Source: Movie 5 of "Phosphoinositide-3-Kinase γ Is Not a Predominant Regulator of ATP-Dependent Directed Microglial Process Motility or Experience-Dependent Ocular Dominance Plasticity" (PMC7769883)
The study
The authors use drugs and knock-out mice to test whether the lipid kinase PI3Kγ acts downstream of the microglial ATP/ADP receptor P2Y12, looking at microglial shape, process movement and visual cortex plasticity.

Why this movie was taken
It compares genotypes in the focal ATP test. Acute mouse cortical slices are filmed by two-photon microscopy; microglia carry EGFP (green, Cx3cr1-EGFP/+). A glass micropipette in the tissue holds 1 mM ATP plus rhodamine dye; one pressure pulse (100 ms) releases ATP at the second time frame. Dye can leak into the image at early time points. The pipette is not labelled in the frames. Images are maximum projections of about 20 µm of tissue, one per minute. Clips appear to run one after another, named at top left: Control first, PI3Kg KO (PI3Kγ knock-out) last, with P2Y12 KO presumably between. The clock at top right reads 00:00 in the first frame and 30:00 (minutes) in the last, and presumably restarts with each clip. Scale bar 20 µm.

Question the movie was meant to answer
How do microglia behave after a local ATP release, and does this differ between genotypes?

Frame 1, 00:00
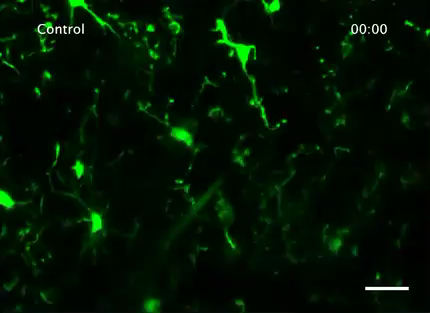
Microglia, the brain's resident immune cells, are at their pre-stimulus baseline here: ATP is not released until the next time point, and no processes converge on a common target. EGFP driven from the Cx3cr1 locus fills their cytoplasm, showing compact somata several tens of micrometres apart, each extending thin, branched processes. One cell sends a beaded process some 35 µm into the neuropil, while many isolated fragments are probably arbors cut off by the roughly 20 µm projection. Neurons, astrocytes and vessels are present but unlabelled.

In healthy cortex, these processes continually extend and retract while the somata stay largely in place. Damaged cells leak ATP, which is broken down to ADP. Microglia sense these nucleotides through P2Y12, a Gi-coupled receptor, and steer actin-driven process growth up the gradient. PI3Kγ, which Gβγ subunits can activate, is a plausible link between receptor and cytoskeleton; the knock-outs test whether it is needed.

The faint, straight shaft ending among the central cells is probably the ATP pipette, so its tip is the likely source to watch. A few somata bear thick, stubby processes, perhaps because slicing itself injures tissue, so this baseline may not be fully quiescent. Motility cannot be judged from one frame.

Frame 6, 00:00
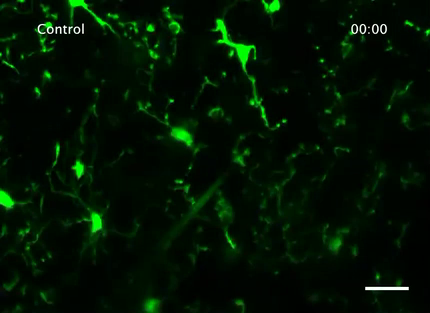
The microglia are still at pre-stimulus baseline. The clock has not advanced, and every soma and major process is where it was, so this is the same time point held on screen rather than a minute of quiet behaviour. It says nothing yet about resting motility. The fine processes that look crisper, mainly to one side of the presumed pipette tip, reflect image compression settling rather than growth.

The sharper view does show that thin, faint microglial branches already lie within roughly 10 to 30 µm of that tip, with no ring or bulbous endings gathered around it. If ATP is released there, these nearby branches would probably meet the steepest nucleotide gradient first and could respond by extending existing tips, without any soma having to migrate. The lack of convergence also suggests that inserting the pipette has not by itself drawn an obvious focal response, at least by this time point.

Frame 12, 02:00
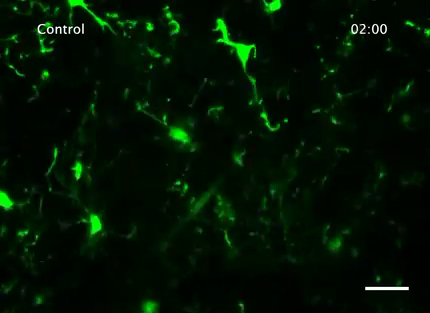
The ATP pulse has been delivered, and the microglia are in the short lag before any visible directed response. At 01:00 a diffuse cloud about 50 µm across appears around the presumed pipette tip, and by 02:00 it is gone. It is best read as leaked rhodamine marking the puff rather than microglial EGFP, and it supports the earlier guess about where the source lies.

The dye's disappearance suggests rapid dilution by diffusion. ATP is probably spreading too, while ectonucleotidases convert it to ADP, the main P2Y12 agonist, but the dye cannot report nucleotide levels.

The somata hold their positions, and the long beaded process of the upper cell still ends in nearly the same place, with no ring of tips around the source. Receptor activation and actin reorganisation may already be under way, unseen. Many fine branches look fainter or broken, but compression makes this poor evidence for retraction.

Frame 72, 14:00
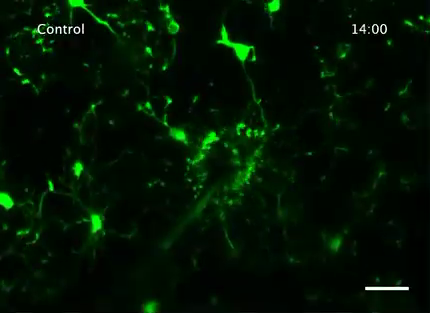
The microglia are now mounting a directed response: they push process tips inward toward the ATP source while their somata stay put. The first bulbous endings show by 04:00 on the upper cell's long process and near the pipette. By 08:00 to 10:00 endings from several sides form a broken ring, and by 14:00 it is denser and tighter, roughly 35 µm across, around a still mostly empty centre just beyond the shaft's tip. This strengthens the reading of that tip as the source.

The upper front advances about 10 µm between 06:00 and 14:00, just over 1 µm/min, a rate consistent with actin-driven extension. Leaked dye would spread outward and fade, whereas this signal moves inward and brightens.

The upper cell's stalk smooths and thins as endings gather at its far end, probably as cytoplasm and membrane shift forward. Tips keep converging long after the brief puff, so they may follow lingering ADP or relayed ATP release. P2Y12 probably guides them, but this control cannot prove it.

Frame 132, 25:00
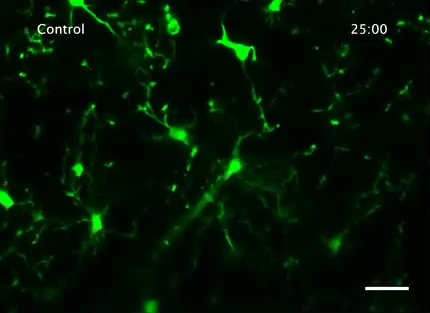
The microglial response peaks and then begins to relax. Between 14:00 and 18:00 the ring closes as endings from several sides merge into one compact mass, roughly 8 µm across, at the pipette tip. The last gap closes at about 3 to 4 µm/min, faster than before, perhaps because the endings meet a steeper local gradient or pull on one another. The mass is about soma-sized, but the surrounding somata have not moved, so it is best read as packed process tips rather than a migrated cell.

Fine radiating branches already show around the site as the ring closes at 17:00 to 18:00 and sharpen by 19:00, so some are probably stalks trailing behind tips that have arrived. The dotted halo then clears, the mass narrows and the upper cell's forked strands resolve into a single process linked to it, while the left cell's source-facing side keeps only a short, broken stalk and its opposite arbor extends a branch away from the source. This suggests that some processes withdraw and resume surveillance while others hold contact, probably as the attractant signal wanes. Beads along the shaft may be processes gripping the glass.

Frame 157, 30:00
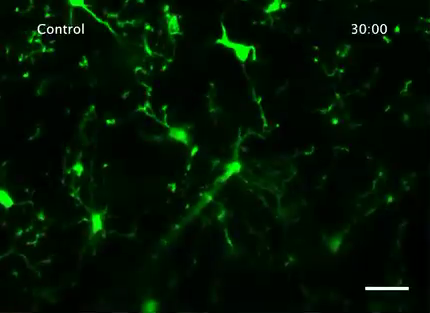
The microglial response is now in slow, partial relaxation: the tips are loosening from the ATP source, but have not abandoned it half an hour into the recording. The packed mass at the pipette tip slims from a rounded knot to a narrower head drawn out along the shaft, while the upper cell stays linked to it by the same thin, kinked process, which gains a short side spur near the source. No new ring forms, so the attractant signal has probably fallen too low to recruit more tips, while adhesion to the glass or to other processes may hold those already there.

Away from the source, surveillance-like remodelling continues. The left cell's outward branch rearranges its distal twigs minute by minute, whereas its source-facing stalk hardly changes. Somata remain in place, so this control responded by process extension rather than migration. Its convergence by about 18 minutes, followed by slow loosening, is the benchmark for the knock-outs.

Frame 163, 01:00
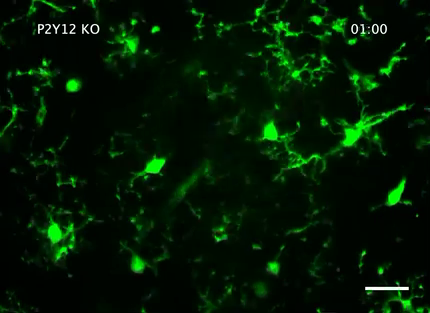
The recording now moves to a different slice, whose microglia lack P2Y12, and these cells are at or just past the ATP pulse with no directed response yet. Their somata and main branches match between 00:00 and 01:00, and no ring of endings surrounds the pipette tip. One minute is too short to show a defect, since control endings first appeared around 04:00.

These microglia still carry elaborate arbors, so losing the receptor has not abolished branching. Two somata lie roughly 25 to 35 µm from the tip, closer than the control's upper cell that responded, so a later failure could not easily be blamed on distance.

A diffuse haze around the tip at 00:00 clears by 01:00, probably leaked rhodamine diluting. It precedes the nominal pulse, so some ATP may have leaked too. ATP and ADP can still act on other purinergic receptors here; without P2Y12, the main ADP-guided steering should be missing.

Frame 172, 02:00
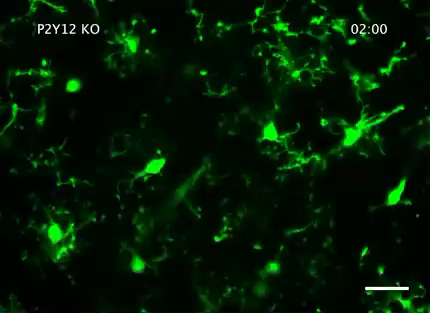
The microglia lacking P2Y12 still show no directed response, but at this stage that is not yet a defect, because the control cells were also in their lag at 02:00. The somata flanking the pipette tip stay in place, no bulbous endings gather around it, and the cell on its far side has not pushed its source-facing arbor inward.

Its fine twigs do change between 01:00 and 02:00, as do those of the arbor above it, with no shared direction. This could be ordinary surveillance, which in earlier work persists when P2Y12 is blocked or missing (PMC5783715), though slight focus drift and compression could produce similar flicker.

No new dye cloud appears at 01:00 or 02:00, so the haze at 00:00 was probably the puff itself rather than an early leak: other control clips from this study carry such haze at 00:00 and go on to converge. Pulse timing here is therefore uncertain by about a minute. The telling comparison begins near 04:00, when control endings first swelled, and sharpens by 08:00 to 10:00, when they formed a ring.

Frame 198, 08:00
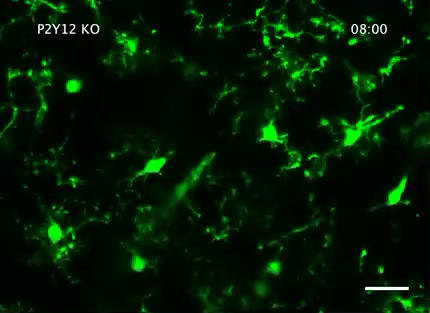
The microglia lacking P2Y12 have now passed the control's response window without mounting its coordinated convergence: at 08:00 no broken ring of bulbous endings surrounds the pipette tip, and the nearby somata have not moved. This fits P2Y12 being the main sensor that turns the nucleotide gradient into steered process growth.

The cells are not immobile, however. The cell beyond the tip loses its upward-curving twig while its lower arbor reorganises into loops, and a thin process farther below roughly doubles its visible length, along a line that misses the tip. The actin machinery for remodelling therefore still seems to work without this receptor.

Two strands above the tip deserve watching: by 07:00 to 08:00 they point roughly toward it. The nearer one reaches about 7 µm closer than at 06:00, to some 12 µm from the tip, but small endings already lay about that near between 02:00 and 05:00, so this looks more like a twig reappearing than a steady advance. The shaft sharpens at the same time, so a focus shift may also have revealed it.

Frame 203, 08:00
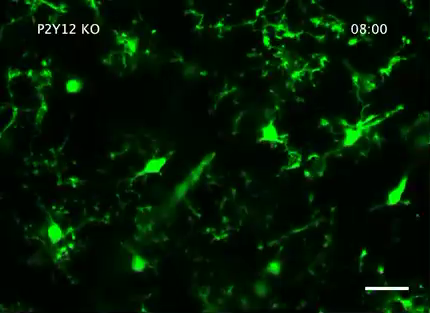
The P2Y12-deficient microglia have not visibly changed, because the clock stays at 08:00 and every soma, twig and process tip holds its place. This is one time point held on screen, so it is neither evidence of stalled motility nor a further test of the two strands above the pipette tip.

The held view does refine one earlier reading. Of the two looped endings beyond the tip, only the nearer one appears to belong to the cell closest to the tip; the other sits at the end of a thin process from the next cell out. The two microglia therefore seem to extend arbors toward each other, meeting roughly 35 to 45 µm from the tip rather than turning to it. The loops may be processes wrapping unlabelled cells or debris, perhaps early phagocytic cups. Either way, these cells can still shape elaborate endings, but not visibly focus them on the ATP source.

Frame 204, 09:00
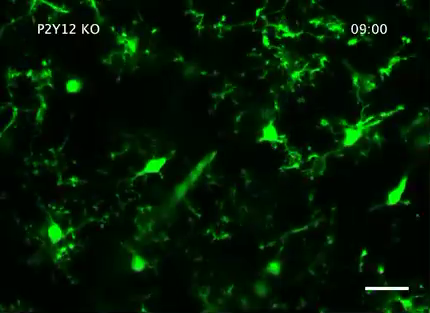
The microglia lacking P2Y12 continue local, undirected remodelling and still do not converge on the ATP source; by 09:00 the control's endings were already forming a broken ring, whereas the space around this pipette tip stays free of gathered endings.

The two strands above the tip do not advance. They look shorter and more broken, which weakens the idea of a delayed response through other receptors and favours chance surveillance or a focus shift. The long process below also stops lengthening.

Farther from the tip, the looped ending of the outer cell changes most: its bulbous lower end fades while the curved part keeps its outline. That probably reflects cytoplasm and membrane redistributing within a process, though one minute cannot establish engulfment. Such local turnover, with somata fixed, suggests these cells lack directional steering more than the ability to remodel.

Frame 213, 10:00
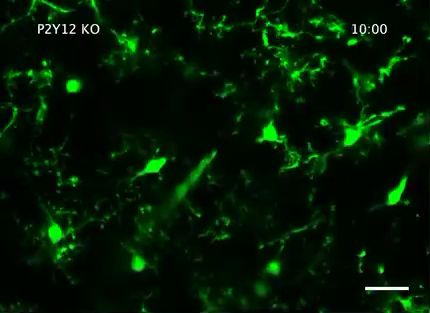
The microglia lacking P2Y12 still reshape their processes locally without steering them to the ATP source: at 10:00 no endings gather at the pipette tip, whereas the control's broken ring had formed by now. The nearby somata stay in place.

The upper of the two strands being watched, nearly 30 µm from the tip, draws into a compact curl instead of advancing. This further weakens the case for a delayed response through other receptors, though a slight focus change could contribute.

The outer cell's looped ending also changes: its lower part becomes a fainter, sheet-like fold while the bright upper arc persists, and a small spur appears between it and the neighbouring cell's loop. Cytoplasm and membrane are probably being redistributed by actin turnover. The loop does not visibly close around anything, so the phagocytic-cup idea gains no support. Remodelling at this distance, without inward growth, again points to lost guidance rather than lost motility.

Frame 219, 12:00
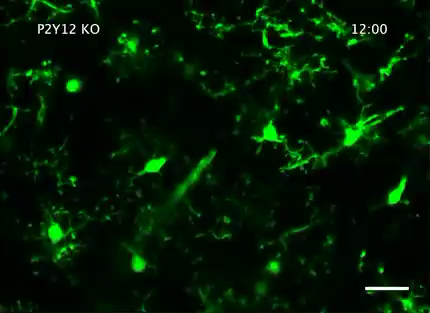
The microglia lacking P2Y12 are still remodelling without converging on the ATP source: at 12:00 the space around the pipette tip holds no gathered endings, whereas the control's ring was tightening by this stage. The largest change is between the two neighbouring cells beyond the tip. By 11:00 the outer cell's bright arc has flattened into a straighter process that lines up with the lower edge of the nearer cell's loop, and by 12:00 its fold is fading. The two arbors now touch or overlap, though a projection cannot separate these. This line points roughly sourceward, but its end stays about 30 µm from the tip, so it is not an advance.

The curled strand above the tip opens into a longer, sideways arc, so its curling was transient, and the long process below loses its distal part. The nearer soma's source-facing spur lengthens by a few µm at most, probably ordinary surveillance. Growth and withdrawal therefore continue together, without a shared direction.

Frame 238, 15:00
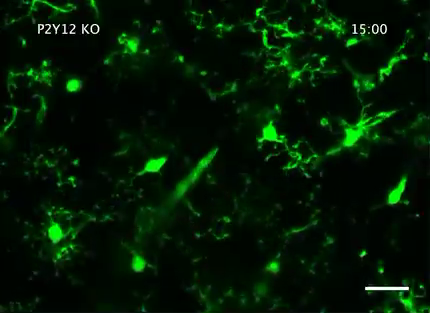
The microglia lacking P2Y12 still do not converge on the ATP source: at 15:00 no endings surround the pipette tip, whereas control endings formed a dense ring by 14:00. The somata hold their positions, and the nearer soma's source-facing spur shortens, confirming that its earlier growth was not the start of a directed response.

The main event is that the line joining the two cells beyond the tip comes apart. It thins at 13:00, and by 14:00 to 15:00 the outer cell keeps a short, tapered stalk, while the distal part breaks into fine, branching twigs that stay beside the nearer cell. Part of that line may therefore have belonged to the nearer cell's arbor, which earlier notes assigned to the outer one. The outer cell's long processes facing away from the source also shorten by a few µm, so it probably withdraws on both sides.

One new twig from the tangle points sourceward but ends some 25 µm short, an isolated extension that looks like surveillance.

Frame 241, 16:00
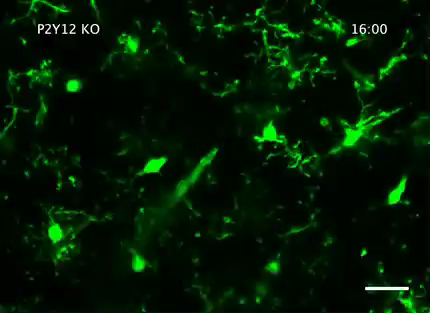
The microglia lacking P2Y12 keep exchanging small branches without steering them to the ATP source. At 16:00 the pipette tip is still bare, whereas between 14:00 and 18:00 control endings were closing their ring into one mass. The somata have not moved.

The outer cell beyond the tip now shows opposite changes on its two sides. Its source-facing stalk thins further, while the paired processes pointing away from the source lengthen by about 2 to 3 µm and a small knob appears on its upper flank. The earlier suggestion that this cell was withdrawing on both sides therefore no longer holds; the outward shortening was brief.

The nearer cell's tangle of twigs is rearranged, but the one pointing sourceward does not advance, and the soma's source-facing spur regains only a µm or two. Such back-and-forth probably reflects local actin assembly and disassembly without a shared directional cue, although slight focus drift could mimic the smallest changes.

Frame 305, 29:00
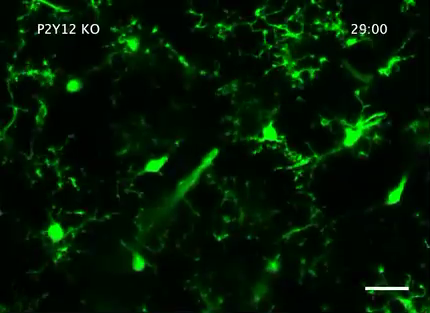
The microglia lacking P2Y12 have missed the entire control response: by 29:00 no bulbous endings surround the pipette tip, whereas control endings had merged by 18:00 and then begun loosening. This argues against a mere delay of several minutes, and the somata still hold their places.

The outer cell redistributes its arbor instead. Its paired outward processes shorten by about 8 µm, mostly between 18:00 and 25:00, then regain some 2 µm by 29:00, while its source-facing stalk extends and visually rejoins the nearer cell's tangle at about 25:00 to 27:00. Their earlier separation was therefore reversible, though overlap cannot be told from contact. This process runs roughly sourceward but ends over 25 µm short, and other twigs from the tangle grow downward, past the source.

Faint twigs also appear nearer the tip, more of them after 26:00, without thickening or gathering; surveillance or a slight focus shift could explain them. Actin-driven growth and withdrawal thus persist, probably without the shared ADP cue that P2Y12 normally reads.

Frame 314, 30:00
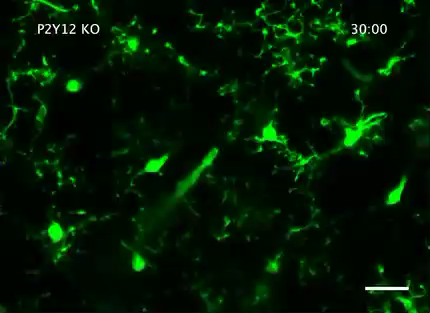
The microglia lacking P2Y12 end their half hour without converging on the ATP source: at 30:00 the pipette tip is bare and the somata are still in place, whereas the control's tips remained packed there.

The last minute again shows local turnover. The nearer soma's source-facing spur shortens by about 4 µm into a small fork, and the sourceward end of the tangle breaks up and fades, so that process was not a late advance. The outer cell's stalk still reaches the tangle. The faint twigs near the tip thin out again rather than building up, which favours surveillance or focus shift over slow recruitment.

These cells probably keep their actin machinery but lack the receptor that biases it toward ADP. A weaker ATP pulse cannot be excluded, because the early haze was about 60% as bright as the control's cloud, but dye clearly reached this tissue and not even a scattered response followed. If PI3Kγ carries the P2Y12 signal, its knock-out should look like this clip; if it is dispensable, tips should converge as in the control.

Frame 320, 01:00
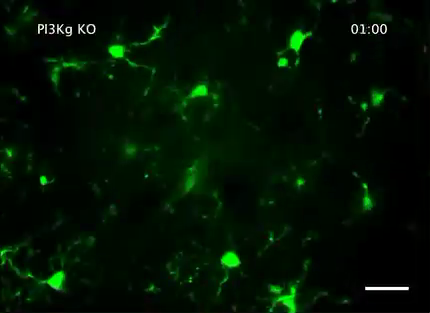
The recording now moves to microglia lacking PI3Kγ, and at 01:00 they show no directed response yet, as expected this early since control endings first appeared around 04:00. The somata and main processes match between 00:00 and 01:00, and no endings ring the pipette tip.

A broad haze around the tip at 00:00, with a core some 30 µm across and faint edges reaching about 40 µm out, falls to roughly a quarter of its brightness by 01:00 but still veils the tip. It is probably rhodamine diluting. Its core is about as bright as the control's cloud, which suggests that a comparable puff reached this tissue, although, as in the P2Y12 clip, it precedes the nominal pulse. Fine branches appearing as it fades are probably unmasked rather than newly grown.

The nearest soma, roughly 25 to 30 µm beyond the tip, already has two processes arching toward the source, and a small ending already lies about 10 µm from it, so orientation or nearness alone cannot count as a response. Visible arbors are sparse, but depth, focus or the haze could explain this. These cells should still have P2Y12, so convergence would suggest that Gβγ-activated PI3Kγ is dispensable, or that other PI3Ks compensate.

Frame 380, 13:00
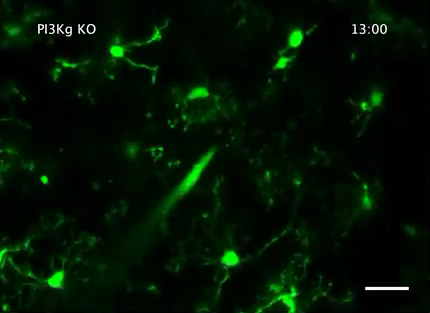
The microglia lacking PI3Kγ are remodelling near the ATP source, but by 13:00 they show only a weak, scattered version of the control response, which had become a dense ring by 14:00. The nearest cell's soma stays fixed roughly 27 µm from the tip. The small ending already present near the source proves, as the haze clears, to tip a thin process from this cell; it stays within about 10 µm of the source, with little advance, until 09:00 and is lost by 11:00. Its two arching processes meanwhile close into a faint loop about 17 µm wide; they may be wrapping an unlabelled cell body rather than aiming at the source.

Recruitment starts from about 09:00. A strand beyond the shaft shifts some 6 µm toward the tip and breaks into fine dots, and by 13:00 a few faint endings lie about 8 to 12 µm from the source, while others accumulate on both flanks, still about 25 to 30 µm away. In the control, endings were swelling by 04:00. Remaining P2Y12 signalling could drive this, though surveillance or focus drift could too. Whether these endings advance and merge will decide.

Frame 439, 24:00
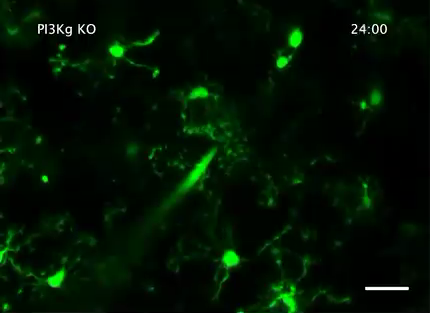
The microglia lacking PI3Kγ are now converging on the ATP source, but later and more loosely than the controls, whose tips had merged by 18:00. Recruitment builds steadily from about 14:00 rather than starting abruptly: single bright endings lie within several µm of the pipette tip by 14:00 to 17:00, fine endings multiply beyond it after about 20:00, and by 22:00 to 24:00 they form a broken arc extending around one side. The nearest cell supplies much of this. Its soma stays fixed while the source-facing edge of its loop condenses into a bright band and advances 5 to 6 µm toward the tip. That edge therefore behaves as a recruitment front, which weakens my suggestion that the loop was simply wrapping a cell body.

Recruitment is uneven: small endings gather along the shaft, but a strand beside it fades instead of arriving. Unlike the P2Y12-deficient cells, these can still focus tips, so P2Y12 probably steers actin partly through other effectors, perhaps other PI3Ks. The delay suggests PI3Kγ aids speed or coordination. A weaker ATP pulse is a less likely cause, since the dye cloud was as bright as the control's, but sparser arbors could contribute.

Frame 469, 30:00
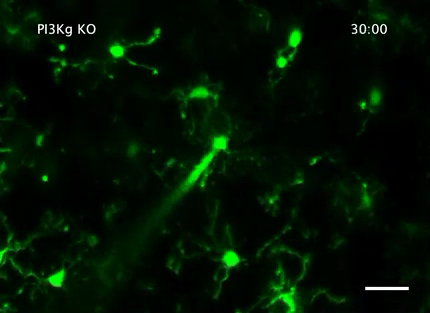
The microglia lacking PI3Kγ complete the convergence: by 30:00 their process tips pack into one mass 6 to 7 µm across at the ATP source, close to the control's 8 µm. The broken arc tightens gradually until about 27:00, gathers into a ragged collar by 28:00 and packs into a dense, still spiky mass by 29:00, which rounds up in the last minute. As in the control, the last gap closes fastest, perhaps because tips meet a steeper local gradient or adhere to one another.

The nearest cell's bright band disappears into this mass, leaving faint strands between it and the unmoved soma, so the knot is packed processes rather than a migrated cell. The halo of endings clears, with fine threads trailing outward.

My earlier "looser" described an unfinished response; the remaining difference is a delay of 11 to 12 minutes. PI3Kγ is therefore not required for convergence here, unlike P2Y12, so the receptor probably has other routes to actin. Control clips from this study differ among themselves by about 10 minutes, so one slice cannot tie the delay to genotype, and the clip ends before any relaxation.

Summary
Microglia survey cortex with fine, motile processes. Damaged cells release ATP, which is broken down to ADP; P2Y12 senses these nucleotides, and blocking it stops processes from converging on an ATP source or injury while surveillance continues (PMC5783715). In the control, a dye cloud marked the puff at 01:00, bulbous endings appeared by 04:00, a broken ring formed by 08:00–10:00, and tips merged at the pipette by 18:00. They then loosened, but still held the source at 30:00. Microglia lacking P2Y12 kept growing, withdrawing and rearranging branches for 30 minutes, yet never gathered at the tip, so they probably lost guidance rather than motility. Microglia lacking PI3Kγ began with a few scattered endings from about 09:00, recruited steadily from 14:00, formed a broken arc by 22:00–24:00, and packed into a mass between 28:00 and 30:00. Nearby somata stayed in place in all three clips, so both responses came from process extension, not cell migration.

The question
The movie answers the question partly. Control microglia send processes to the ATP source (control 00:00 versus 08:00–18:00 and 30:00). Without P2Y12 they do not (P2Y12 KO 09:00, 29:00 and 30:00), a clear difference. Without PI3Kγ they still converge, 11 to 12 minutes later than the control (PI3Kg KO 13:00, 24:00 and 30:00). Here, then, PI3Kγ is not strictly required, but may promote a fast response. One slice per genotype cannot establish that delay. Controls in three companion movies of this study merged at about 10, 14 and 20 minutes, so slices vary by some 10 minutes; still, the knock-out is later than all of them, and a slice given the PI3Kγ inhibitor IPI-549 merged at about 23 minutes. In both knock-out clips, delivery is inferred from haze at 00:00, before the nominal pulse; companion controls carry such haze and still converge. The PI3Kγ clip's haze was as bright as the control's, the P2Y12 clip's about 60% as bright, though dye does not report ATP.

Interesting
1. The last gap closed fastest in both converging clips (control 14:00–18:00; PI3Kγ knock-out 27:00–29:00). Tips may meet a steeper gradient, adhere, or relay ATP. The acceleration is fairly clear, its cause a guess. Tip tracking with an extracellular ATP sensor, with ectonucleotidases or adhesion blocked, could separate these.

2. The control upper cell's beaded process became a thin stalk as endings gathered at its far end (00:00 versus 30:00). It may move existing cytoplasm and membrane forward rather than only adding new material. I am moderately sure of the thinning, less of its meaning, because focus could contribute. Volumetric imaging with membrane and cytoplasmic labels would test it.

3. The PI3Kγ knock-out response was delayed, then nearly as compact as the control's (6–7 versus 8 µm). Slower P2Y12 signalling or compensation by other PI3Ks is possible. In a companion clip the broad PI3K inhibitor wortmannin left no convergence by 30 minutes, which fits other PI3Ks carrying part of the signal, but no dye puff was visible there. Confidence is low; repeated calibrated puffs on PI3Kγ knock-out slices, with and without inhibitors of the other isoforms, would help.

